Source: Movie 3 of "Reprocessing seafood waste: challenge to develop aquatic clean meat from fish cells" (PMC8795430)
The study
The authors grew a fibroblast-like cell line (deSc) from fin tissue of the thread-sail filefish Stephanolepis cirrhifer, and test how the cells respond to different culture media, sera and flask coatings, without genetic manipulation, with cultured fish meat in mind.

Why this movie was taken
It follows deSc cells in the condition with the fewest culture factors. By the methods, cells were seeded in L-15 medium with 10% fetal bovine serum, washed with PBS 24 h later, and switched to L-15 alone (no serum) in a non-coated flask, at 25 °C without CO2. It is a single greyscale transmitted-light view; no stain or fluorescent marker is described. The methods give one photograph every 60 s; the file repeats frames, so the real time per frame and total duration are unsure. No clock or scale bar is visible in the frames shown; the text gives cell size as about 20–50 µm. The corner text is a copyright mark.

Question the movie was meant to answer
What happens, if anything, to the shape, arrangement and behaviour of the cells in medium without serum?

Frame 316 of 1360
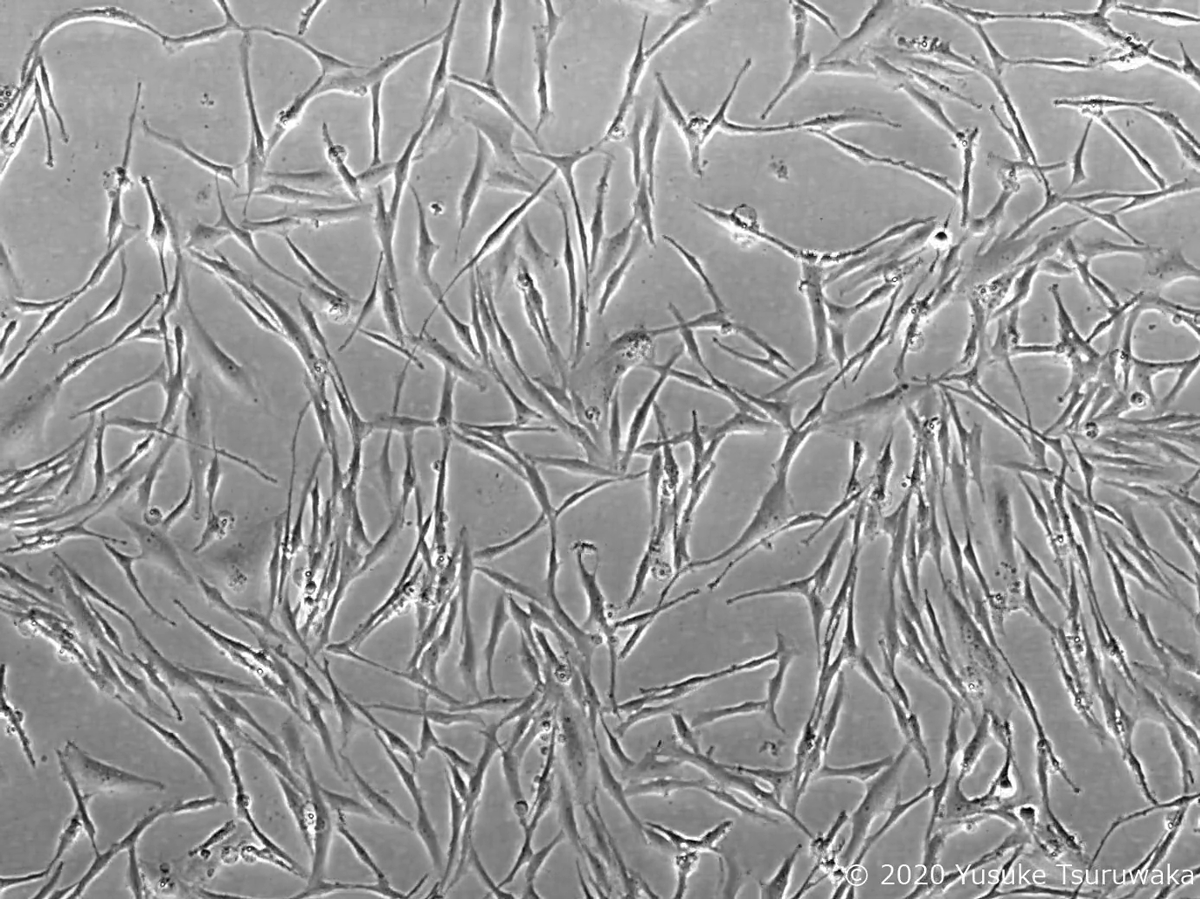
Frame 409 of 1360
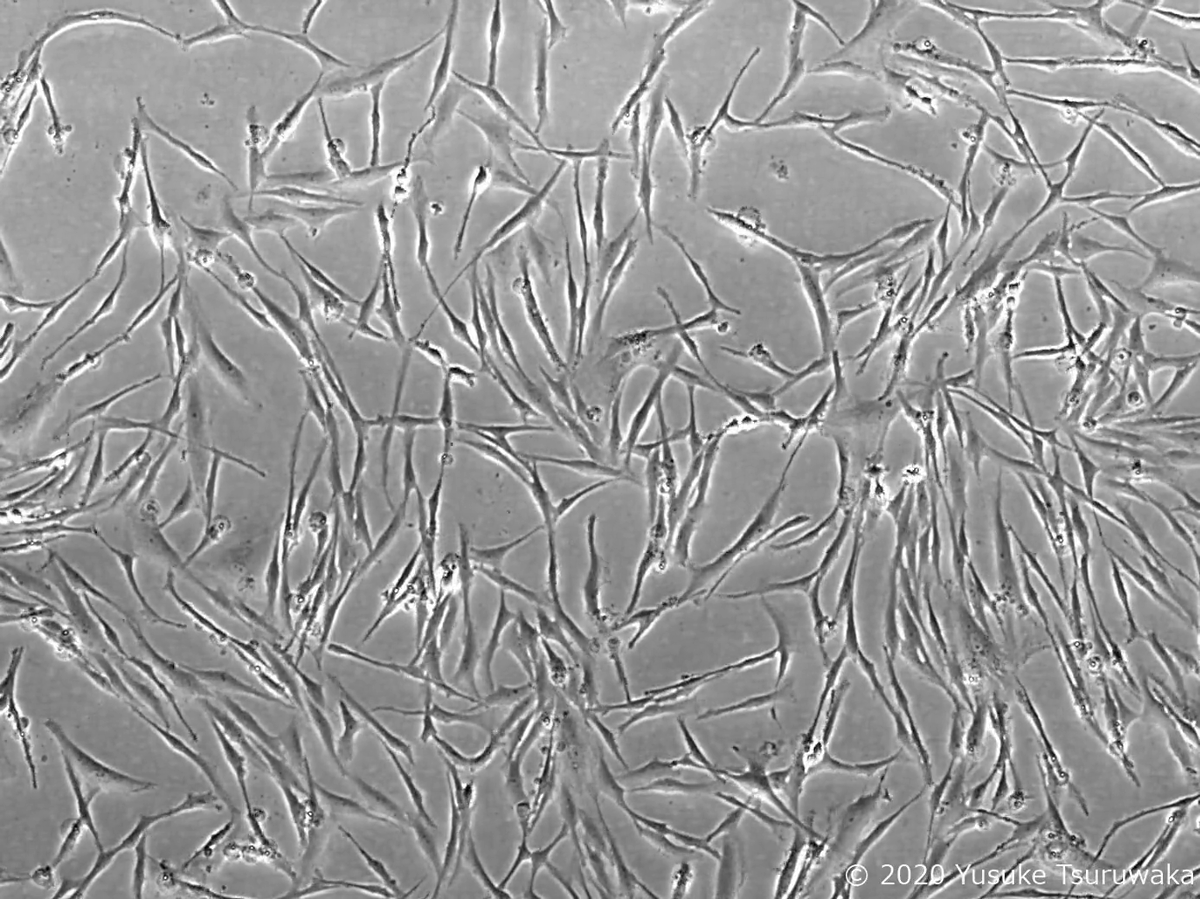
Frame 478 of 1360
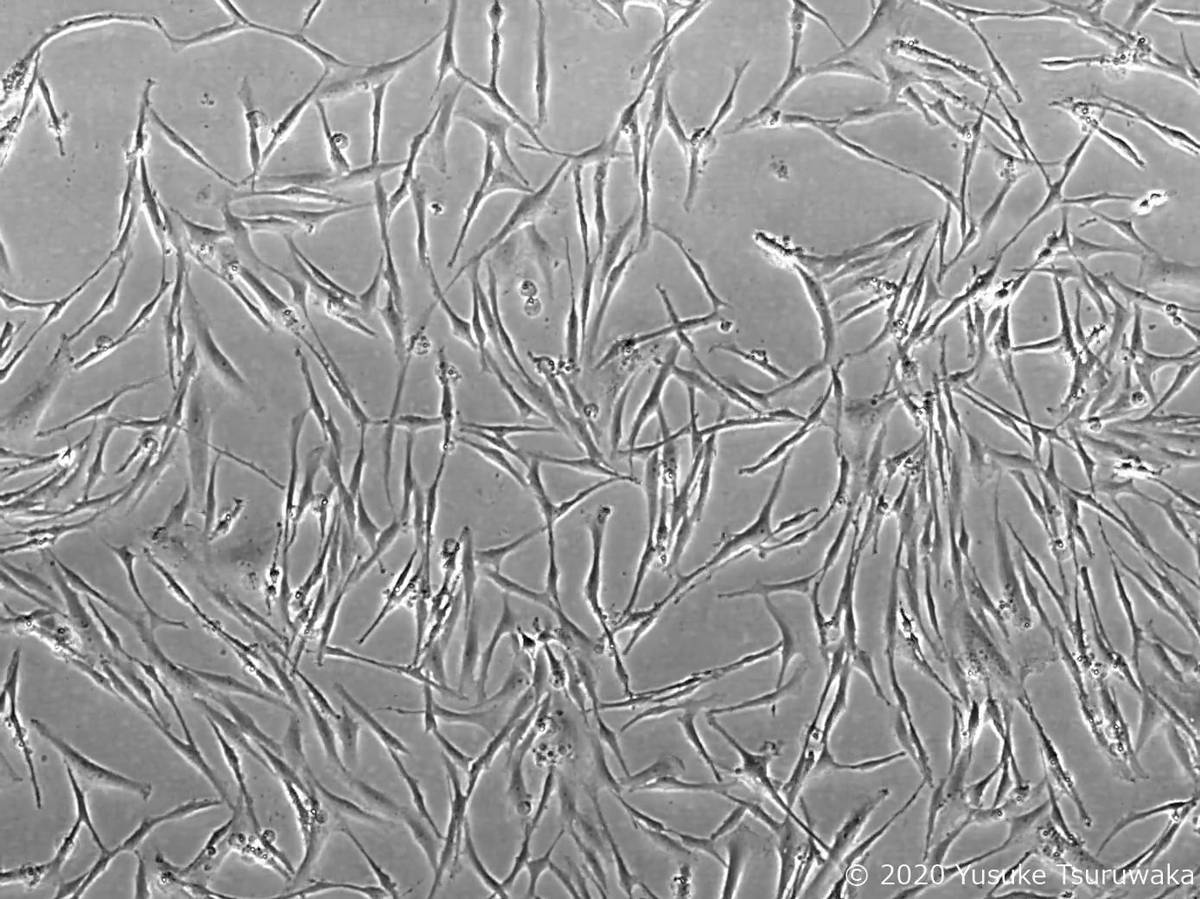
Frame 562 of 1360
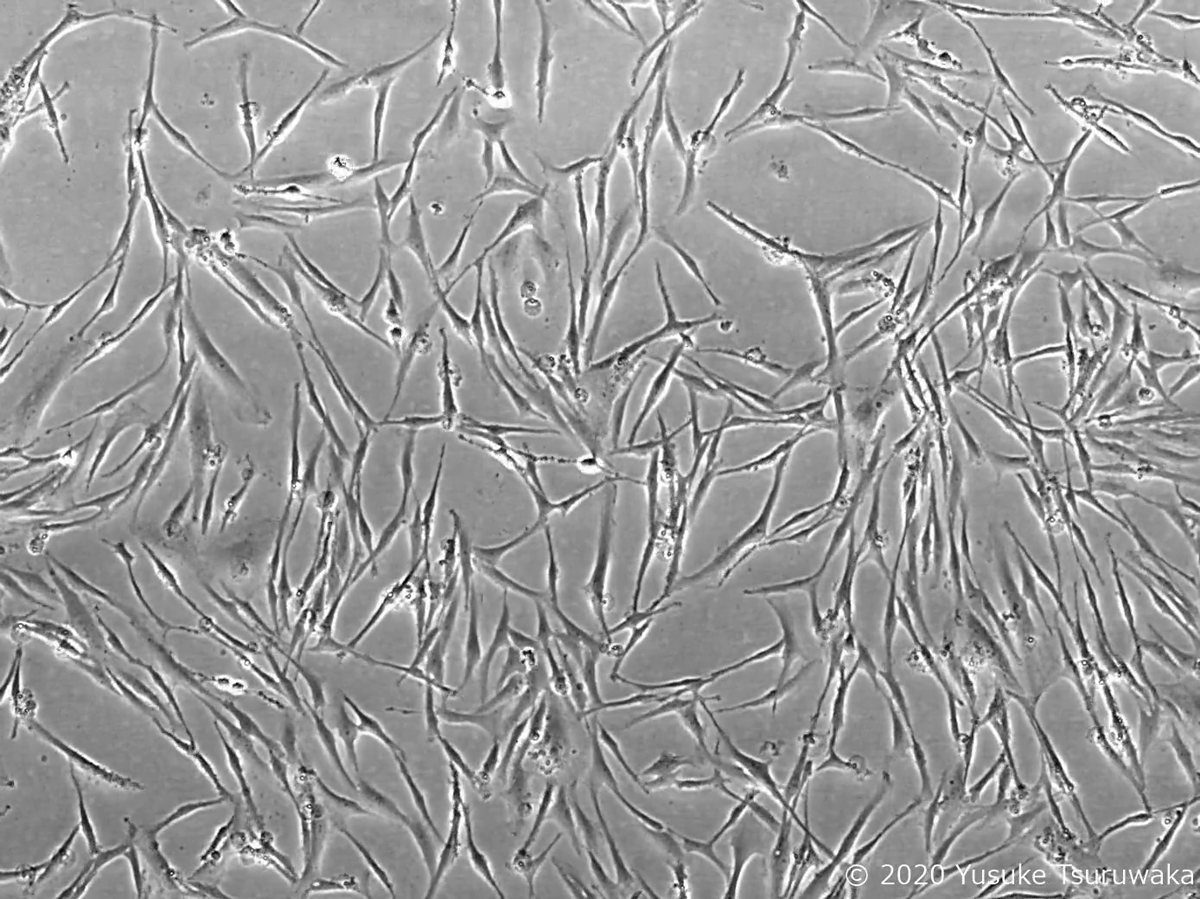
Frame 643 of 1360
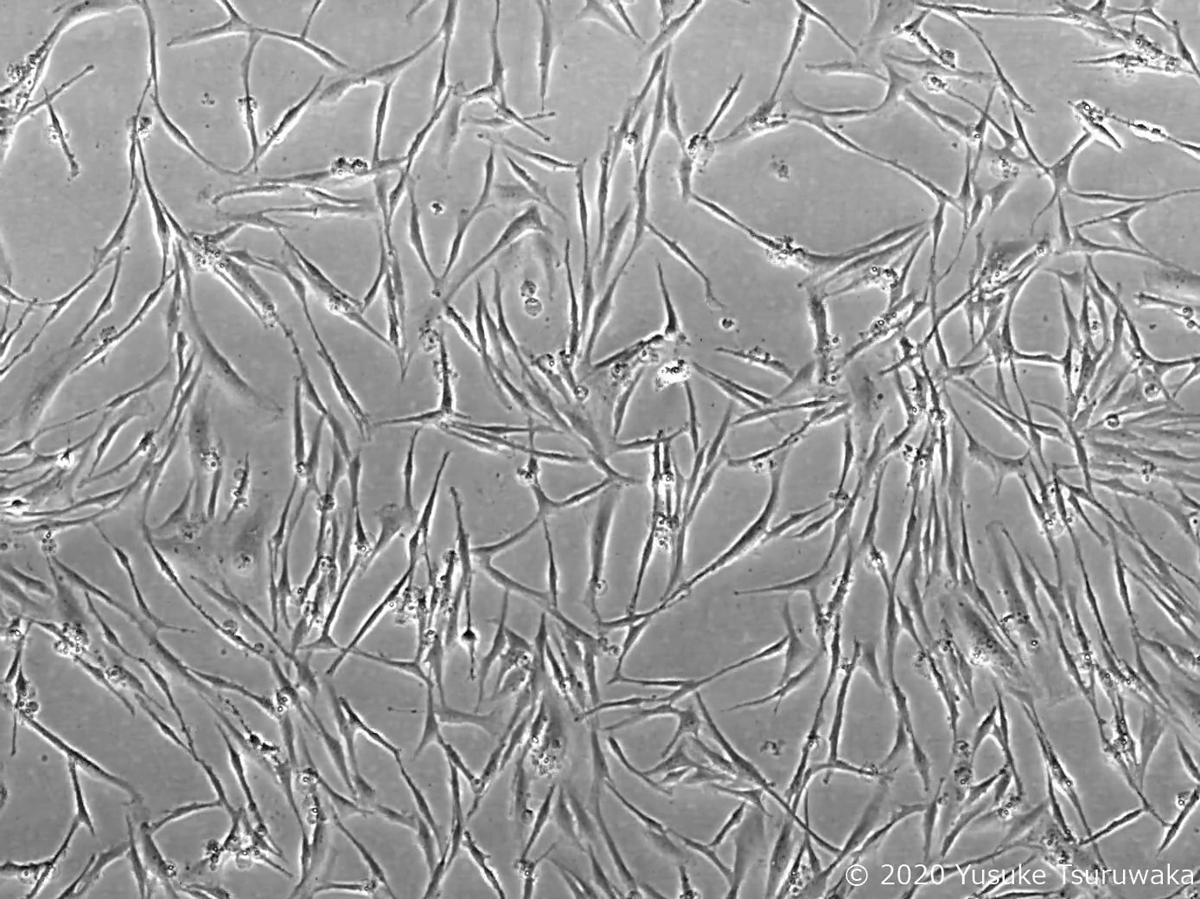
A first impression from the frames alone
A few spread cells become long-term hosts for vesicles while nearby spindles stay cleaner. Seen: small refractile vesicles gather on the same spread cells for hundreds of frames. The lower broad cell carries them from about frame 311 to the end, and the upper mesh hosts become heavily laden from about 583, while many adjacent spindles carry few. Known: fibroblasts can engulf apoptotic cells. Inference: broad cells may act as scavengers of dying neighbours, or simply offer more sticky area. Self-generated blebs or vacuoles are alternatives. Unequal loading would be a functional difference within a nominally uniform line.

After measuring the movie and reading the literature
Cells carry remains of neighbours that died there
In one movie of fish fin cells kept without serum, two of three bead-carrying cells singled out by the first viewer got their beads when a neighbour died on or against them, and thin cells carried such beads as well as broad ones.

What could not be tested comes first: nothing in this unlabelled movie can say whether a remnant lies on or inside its host, so scavenging itself is untested. What can be tested is where the clusters arise and whether broad cells carry more for their size.

The clusters are real and persist at 3 of 3 named places; frames are distinct and steady. At the lower broad cell, a slender cell lies over its lower edge until frame 196, is a bright lumpy body by 202, and by 217 is the ring-and-bead cluster that then stays. At the arch, a cell attached to a thin strand collapses at about frame 28 and its remnant straddles the strand for most of the movie. The third host, in the upper mesh, was already granular before a bright lumpy flash at 286-289, and its origin is unresolved.

Across the field, at the 84 strongest sudden changes, taken without sorting, granules rose at 69 sites, against 34 of 84 random cell sites matched for time and starting count, and stayed raised. Sorting by eye sharpens this (50 of 51 non-divisions) but used pictures of the outcome. Divisions gave a rise too (15 of 22) that did not last. Backward tracing shows the origin in only about 4 of 28 randomly chosen clusters, so I do not claim most clusters are proven remnants.

The claim that spindles stay cleaner is not supported. Thin cells carry clusters throughout the field, and the widest regions were never the densest in 8 of 8 frames. Against me, the widest class had the largest relative rise, from a low start, and about twice the absolute rise of the thinnest; segmentation is coarse. This weakens the case against selective loading without making one for it.

The paper's SEM shows lumpy bodies on cell surfaces, though on a collagen-coated slide. Fig. 3 cannot settle the matter. The text and Methods do not discuss cell death here. A few in-place deaths also occur in Movies 1 and 2, so serum withdrawal is not required; rates were not compared and cause is untested.

Fibroblast uptake of dead cells is long known; PMC6695441, the nearest paper opened, proves it in 21 mammalian lines. What remains is a description: in this fish line, remains of dead cells can stay for hundreds of frames on the neighbour they fell on. I judge it ordinary, with no good evidence for a special class of scavenger.

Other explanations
1) Broad cells as specialised scavengers. For: largest relative rise in the widest class; a lamella moves past a corpse at ~307-370; wide cells heavily laden by ~700-961. Against: widest class never densest in 8 of 8 frames; thin cells laden too; one of the named hosts, the arch, is itself mostly thin; clusters at 2 named hosts arrived at once with a death. About 10%.
2) Ordinary uptake of remains whatever the cell shape: compatible, would follow the death; untested. About 30% for a meaningful fraction.
3) Host's own vacuoles, lipid or blebs. For: granules grow around the broad cell's nucleus at ~300-500; the upper mesh patch was granular before its flash; deSc cells fill with droplets in Movie 5. Against: abrupt appearance with loss of an overlying cell at 2 named hosts. About 25% as a contributor, 10% as main source.
4) Larger area: a big cell lies under more deaths and so carries more in total. Fits the absence of higher density; about 40% as the reason broad hosts stand out.
5) Imaging artefact: rejected.

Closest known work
Nearest opened: PMC6695441 (passages). Each of 21 normal human and rat cell lines, fibroblasts included, took up dead cells of the same line. Same: non-immune cells with dead neighbours. Differs: heat-killed targets and dyes that prove uptake. PMC5712531 (abstract passage): fibroblasts have been known for half a century to engulf apoptotic cells.
Abstract only, not opened: PMC5356702 (serum deprivation induces apoptosis in naked mole-rat skin fibroblasts); PMC4047485 (scorpionfish fin fibroblast line, no corpses mentioned); PMC3312890 (astrocytes actively collect dead cells in culture).
Left as new: only the description of remnants staying hundreds of frames on neighbours in this fish line; no new mechanism.

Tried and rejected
First granule score (threshold 6) found zero clusters everywhere, including the two known ones; failed its positive control and discarded. Bright-body detection caught mostly divisions and lasting bright edges, so sudden local change was used. Random sites matched on time only started with fewer granules (2.80 versus 4.83), so they were replaced by sites matched on starting count. Backward tracing in a fixed window shows the origin in only about 4 of 28 because hosts move. Cross-movie cluster counts are not used as a control, since rounded cells and lipid droplets also score.

